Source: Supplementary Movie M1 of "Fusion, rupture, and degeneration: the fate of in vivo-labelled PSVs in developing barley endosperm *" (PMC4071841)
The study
The authors image protein storage vacuoles (PSVs) live by confocal microscopy in sections of developing transgenic barley seeds, comparing aleurone, subaleurone and central starchy endosperm at different days after pollination (DAP).

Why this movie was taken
It is the live time series behind Fig. 5, following PSVs in subaleurone cells at 10 DAP. Sections were mounted in tap water. The seeds express TIP3-GFP (green), a tonoplast aquaporin fusion marking the PSV membrane. Blue is not explained for this movie; it is probably autofluorescence (405 nm excitation), which the paper associates with storage protein bodies. Single view, no labels or printed clock. Images were acquired every 6 s; the file has 10 frames, so about 54 s if each frame is one acquisition. The figure has 5 µm scale bars, but none is visible in the movie. The figure covers two neighbouring cells; whether the movie shows the whole field or a crop is unsure.

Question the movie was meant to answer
Do the TIP3-GFP-labelled membranes and the compartments they bound change in shape, number or position over tens of seconds, and if so how?

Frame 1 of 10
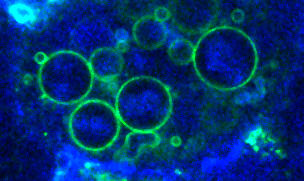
Subaleurone cells at 10 DAP are filling with storage protein, which they keep in protein storage vacuoles (PSVs). Each PSV is bounded by a tonoplast carrying TIP3, an aquaporin that lets water cross, so the TIP3-GFP fusion outlines the compartment. In cereal endosperm generally, soluble albumins and globulins travel from the ER through the Golgi to PSVs, while most prolamins collect in ER-derived protein bodies that can end up in PSVs (PMC7002727). The movie asks whether these membranes remodel within tens of seconds.

At the start, the PSVs form a population of mixed size. Four large ones are nearly perfect circles in section, as expected of fluid-filled compartments whose membrane is under tension. Three of them crowd together, and smaller TIP3-bounded compartments press against them or lie free in the cytoplasm. Behind the left PSV and its medium-sized neighbour lies another round PSV with only a weak TIP3-GFP rim, and part of a further large one shows beside the isolated PSV. Where neighbours touch, the TIP3-GFP line brightens, probably because two tonoplasts lie closer than the microscope can resolve. The lumens still look separate, so these are contacts and not yet evidence of fusion. One compartment, beneath the central PSV, is indented and irregular, suggesting a slack membrane or one being deformed. In the large PSVs probable autofluorescence gathers in loose, grainy patches, clearest in the central and isolated ones, so their protein may be aggregated rather than evenly dissolved.

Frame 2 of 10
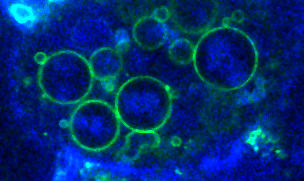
Within about 6 s the small compartments move while the large PSVs hold their size, roundness and contacts, so no lumens have merged. A small TIP3-bounded compartment now sits against the top of the isolated large PSV, where none was visible before. Beside the lower-left PSV, a faint patch has become a distinct round body touching the tonoplast. It carries both TIP3-GFP and probable autofluorescence throughout, so it may be a small vacuole packed with storage protein, or a tiny one whose lumen is too small to resolve.

These bodies probably drifted in the cytoplasm, by actin-based or thermal motion, and entered this optical plane. Arrival from above or below is simpler than budding from the large PSVs, but one plane cannot separate the two. The indented compartment stays pressed to the central PSV, its inner fold a little clearer. Holding this slack shape beside a taut neighbour suggests their lumens remain separate.

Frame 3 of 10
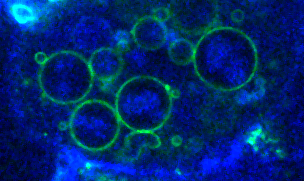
Small TIP3-bounded compartments keep jostling around the large PSVs, which stay round, separate and the same size, so there is still no fusion. The body beside the lower-left PSV now shows a thin TIP3-GFP rim around a dimmer lumen. This favours a small vacuole first cut through its cap over a protein-packed body. The free compartment near the indented one keeps its ring, so it too is a hollow vacuole, and it barely moves.

The compartment on top of the isolated PSV is no longer visible. It most likely left the plane, since its contact lasted only about 6 s and the large PSV did not visibly deform, though absorption of so small a vesicle cannot be excluded. A small ring is now clearer beside the central PSV, with a compact bright TIP3-GFP spot next to their contact.

The indented compartment keeps its bent, two-lobed outline, its top still flattened against the central PSV; only the sharpness of its membrane changes. A non-spherical shape held this steadily suggests a slack vacuole, probably under little pressure, rather than one in rapid motion.

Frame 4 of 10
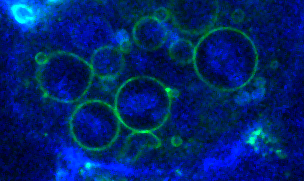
One large PSV now loses its roundness, the first visible shape change in a taut compartment. The left PSV flattens along its upper side and forms a blunt corner where it meets its medium-sized neighbour. Its outer flank, next to a small vacuole docked there since the start, blurs to about twice its earlier thickness, probably because the tonoplast there has tilted. Its section has not yet grown. The TIP3-GFP line shared with the neighbour is shorter and dimmer, but a membrane still separates the lumens, so fusion is not shown. The tonoplast may be pulled by that contact or by cytoskeleton, or may have slackened. Movement during the scan could also distort its outline. The other three large PSVs keep their shape and size, arguing against general swelling or shrinkage.

The small vacuole beside the lower-left PSV is no longer distinct, while the one docked on the left PSV's outer flank remains a clear ring. Near the isolated PSV, an autofluorescent patch present from the start resolves more clearly into clustered round bodies, possibly storage protein bodies. The indented compartment keeps its two-lobed shape.

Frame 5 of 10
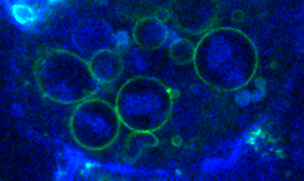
The left PSV now moulds around its medium-sized neighbour, so its deformation is continuing, and a one-off scan artefact looks less likely. Its side facing the neighbour has turned concave, and its lumen pushes out beneath the neighbour toward the central PSV. Its section grows by nearly a fifth in 6 s while the other large PSVs stay constant; flattening or a shift in depth could explain so fast a gain. The TIP3-GFP line shared with the neighbour has lengthened but still separates the two lumens. The neighbour stays round and bulges into the left PSV, which probably means the left PSV has the slacker tonoplast or lower internal pressure.

TIP3-GFP is faint at the tip of the protrusion, which pushes against a small labelled patch. The membrane there may be tilted or the patch may be joining the left PSV; this plane cannot tell. On the far side the docked small vacuole is no longer a clear ring, leaving only a small labelled remnant within the blurred tonoplast. It may have fused or moved out of plane. If it fused, it was too small to explain the larger section.

The indented compartment keeps its bent, two-lobed shape, and the other large PSVs stay round.

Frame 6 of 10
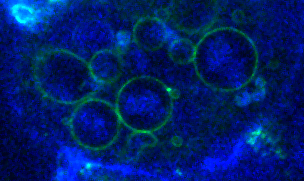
The left PSV holds its moulded shape for another 6 s. Its tonoplast still curves inward around the medium-sized neighbour, their shared TIP3-GFP line still separates the two lumens, and the pointed protrusion persists beneath. This is therefore a sustained deformation, not a passing flicker.

Inside its lumen, near the base of the protrusion, a short TIP3-GFP-bearing fragment now appears detached from the outline; earlier only a faint nub lay against the membrane there. The other large PSVs show no such fragment. It could be tonoplast folding or released inward, perhaps membrane left over from fusion with a small vacuole, or a fold joined to the tonoplast above or below this plane. It is faint, so it needs to persist before it counts as internalised membrane.

A small vacuole is again visible on the outer flank of the lower-left PSV. If it is the earlier one, it was out of plane rather than absorbed. The vacuole once docked on the left PSV's outer flank does not return. The indented compartment keeps its outline, and the other large PSVs stay round.

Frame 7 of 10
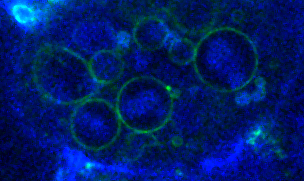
The left PSV stays moulded around its medium-sized neighbour, and the TIP3-GFP line between them remains continuous, now traceable further beneath the neighbour. The two are therefore still separate compartments pressed together about 18 s after the deformation began. The left PSV's section keeps creeping up, now about a fifth larger than at the start, and its outer upper margin stays broad and diffuse, probably because the tonoplast there is tilted or moving through the plane. The weakly rimmed PSV behind the pair is still distinct from the neighbour.

The fragment near the protrusion has faded, while another faint TIP3-GFP-bearing streak appears in the upper part of the same lumen. One piece of membrane could have moved, or two folds could be crossing the plane, so internalisation remains unproven.

The small vacuole flanking the lower-left PSV is fainter and now sits slightly apart from a smooth, uninterrupted tonoplast, so this contact looks reversible and did not lead to fusion. The indented compartment keeps its two lobes, though one becomes pointed where its membrane meets a thin labelled strand. The other large PSVs stay round.

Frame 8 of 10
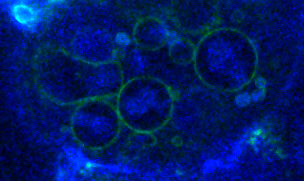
The left PSV and its medium-sized neighbour have most likely fused, the strongest evidence of fusion so far. The TIP3-GFP line that separated them through frame 7 is gone. One continuous outline takes in the left PSV and about two thirds of the neighbour's former territory, and reaches the central PSV. Its section nearly equals the two former sections added together, and autofluorescence stays higher on the neighbour's side, as if its contents were not yet mixed. The prolonged contact therefore looks like docking before a membrane merger that took at most one 6 s interval. In rice aleurone, too, a large and a small vacuole touch before they fuse (PMC5259747). The neighbour could instead have left the plane as the left PSV spread into its place.

In the same interval the weakly rimmed PSV behind the pair slides by about a quarter of its diameter into the rest of the neighbour's place, and the merged compartment's upper tonoplast sags around it. Joining two spheres leaves more membrane than their combined volume needs, so a slack tonoplast is expected before any rounding. A faint TIP3-GFP-bearing speck lies in the lumen, but similar pieces were there before the septum vanished, so it need not be leftover septum.

The indented compartment's lower lobe fades while its upper part stays put; the other large PSVs stay round.

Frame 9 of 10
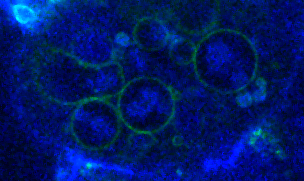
The merged PSV stays a single compartment for a second frame. No TIP3-GFP septum returns between the former left PSV and its neighbour, which strengthens the case for fusion, though one plane still cannot exclude a septum lying out of focus. Its tonoplast has not rounded up. The upper membrane sags a little further around the weakly rimmed PSV, while the lower one, nearly straight before, now drapes over the round lower-left PSV. This leaves a waisted outline with a rounder lobe beside the central PSV. A slack vacuole yielding to tauter neighbours would look like this, and complete rounding probably needs water entry or membrane removal over a longer time. Autofluorescence is still higher in the neighbour's former side, so the contents remain unmixed or lie partly out of plane.

The speck in the lumen is no longer where it was. A small TIP3-GFP-bearing spot now lies near the lower membrane and another near the outer margin, so pieces of membrane may be moving inside, or different folds are crossing the plane; leftover septum remains unproven.

The indented compartment stays in place as a faint outline under the central PSV. The other large PSVs stay round.

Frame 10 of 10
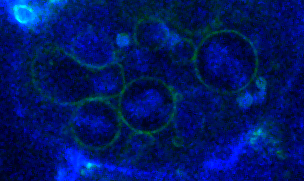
The merged PSV ends the movie as one slack, bent compartment, with no TIP3-GFP septum returning in this third frame. Its outer lobe is better outlined, but its upper tonoplast still sags and its lower one still drapes over the lower-left PSV. It is therefore settling against its neighbours rather than rounding up. Autofluorescence stays higher and patchier in the lobe beside the central PSV; storage protein that is aggregated would mix slowly, but out-of-plane material could look the same.

The sag cups a round PSV with a weak but nearly complete TIP3-GFP rim. This PSV lay behind the pair from the start, visible alongside the neighbour until the septum vanished, so it is not the neighbour displaced. It keeps edging into the space the neighbour left. Fusion therefore remains the likeliest reading, but is unproven in one plane.

The spot near the lower membrane is gone, but two others lie elsewhere in the lumen. TIP3-GFP-bearing pieces have now been seen inside this PSV in every frame since the sixth, while the other large PSVs stay almost free of them. Internalised membrane or tonoplast folds could both explain this.

The indented compartment is now a faint outline. Over about 54 s, one PSV remodels strongly while the three other large PSVs stay round and separate.

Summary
Subaleurone cells store protein in PSVs, each bounded by a tonoplast that TIP3-GFP outlines. At the start, four large PSVs are round and apparently taut, while smaller vacuoles touch them or move nearby. For about 12 s only the small vacuoles change noticeably. From about 18 s the left PSV loses its roundness, and by 24 s its section has grown by nearly a fifth and it moulds around its medium-sized neighbour, with a membrane still between them until about 36 s. At 42 s that septum is gone and one outline, with a section close to the sum of the two, spans the left PSV and about two thirds of the neighbour's place, most likely because the two fused within one 6 s interval. At the same moment a weakly rimmed PSV behind them slides into the rest of that place. To the end, at about 54 s, the merged compartment stays slack and bent, yielding to the bodies around it. The three other large PSVs stay round and separate, their sections constant within about 4%, so contact alone did not bring fusion. TIP3-GFP on the isolated PSV falls by about two thirds, probably through bleaching, but neighbouring membranes remain visible where the septum vanishes.

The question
The movie answers partly. Shape change is clear: the left PSV deforms and holds its new form (frames 4 to 7), then becomes a bent, waisted compartment. The indented compartment mostly keeps its shape and fades. Number probably falls by one through fusion, since the septum present in frame 7 is absent in frames 8 to 10. The PSV cupped by the merged compartment was already present beside the neighbour in frames 1 to 7, so it is not the displaced neighbour. Fusion is strongly supported but unproven in one plane. Position changes among small vacuoles, where focal drift is hard to separate from movement or absorption, and in the weakly rimmed PSV, which moves by about a quarter of its diameter as the septum vanishes. The three other large PSVs barely change.

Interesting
First, slackening precedes the merger by about 24 s. The small vacuole docked on the left PSV's outer flank is still a clear ring when the deformation begins and is lost 6 s later, as the section grows. Even if it fused, it would have added only about 1% in volume and 4% in membrane, taking both as spheres, so it cannot explain the change; flattening, water loss or a shift in depth are likelier. Low confidence, and illumination or cutting could contribute. Fast z-stacks, a membrane-tension probe and lower laser exposure would test this.

Second, TIP3-GFP-bearing pieces appear inside the left PSV from 30 s, before the septum vanishes, and are present in every later frame, while the three other large PSVs stay almost free of them. In yeast, vacuole fusion at the rim of a contact cuts out the membrane between the partners and releases it inside (PMC6299085), but the early start here means they cannot all be that septum. They may be folds or membrane from smaller fusions. Moderate confidence that they are real, low on their origin. Fast z-stacks would show whether they are free.

Third, a bright TIP3-GFP spot persists beside the contact between a small vacuole and the central PSV, strongest in frames 2 to 7 and much dimmer afterwards, without visible fusion. It may be a tethering site or simply overlapping membranes. Moderate confidence that the contact lasts, low on its meaning. Super-resolution imaging with tagged HOPS or SNARE proteins could distinguish them.

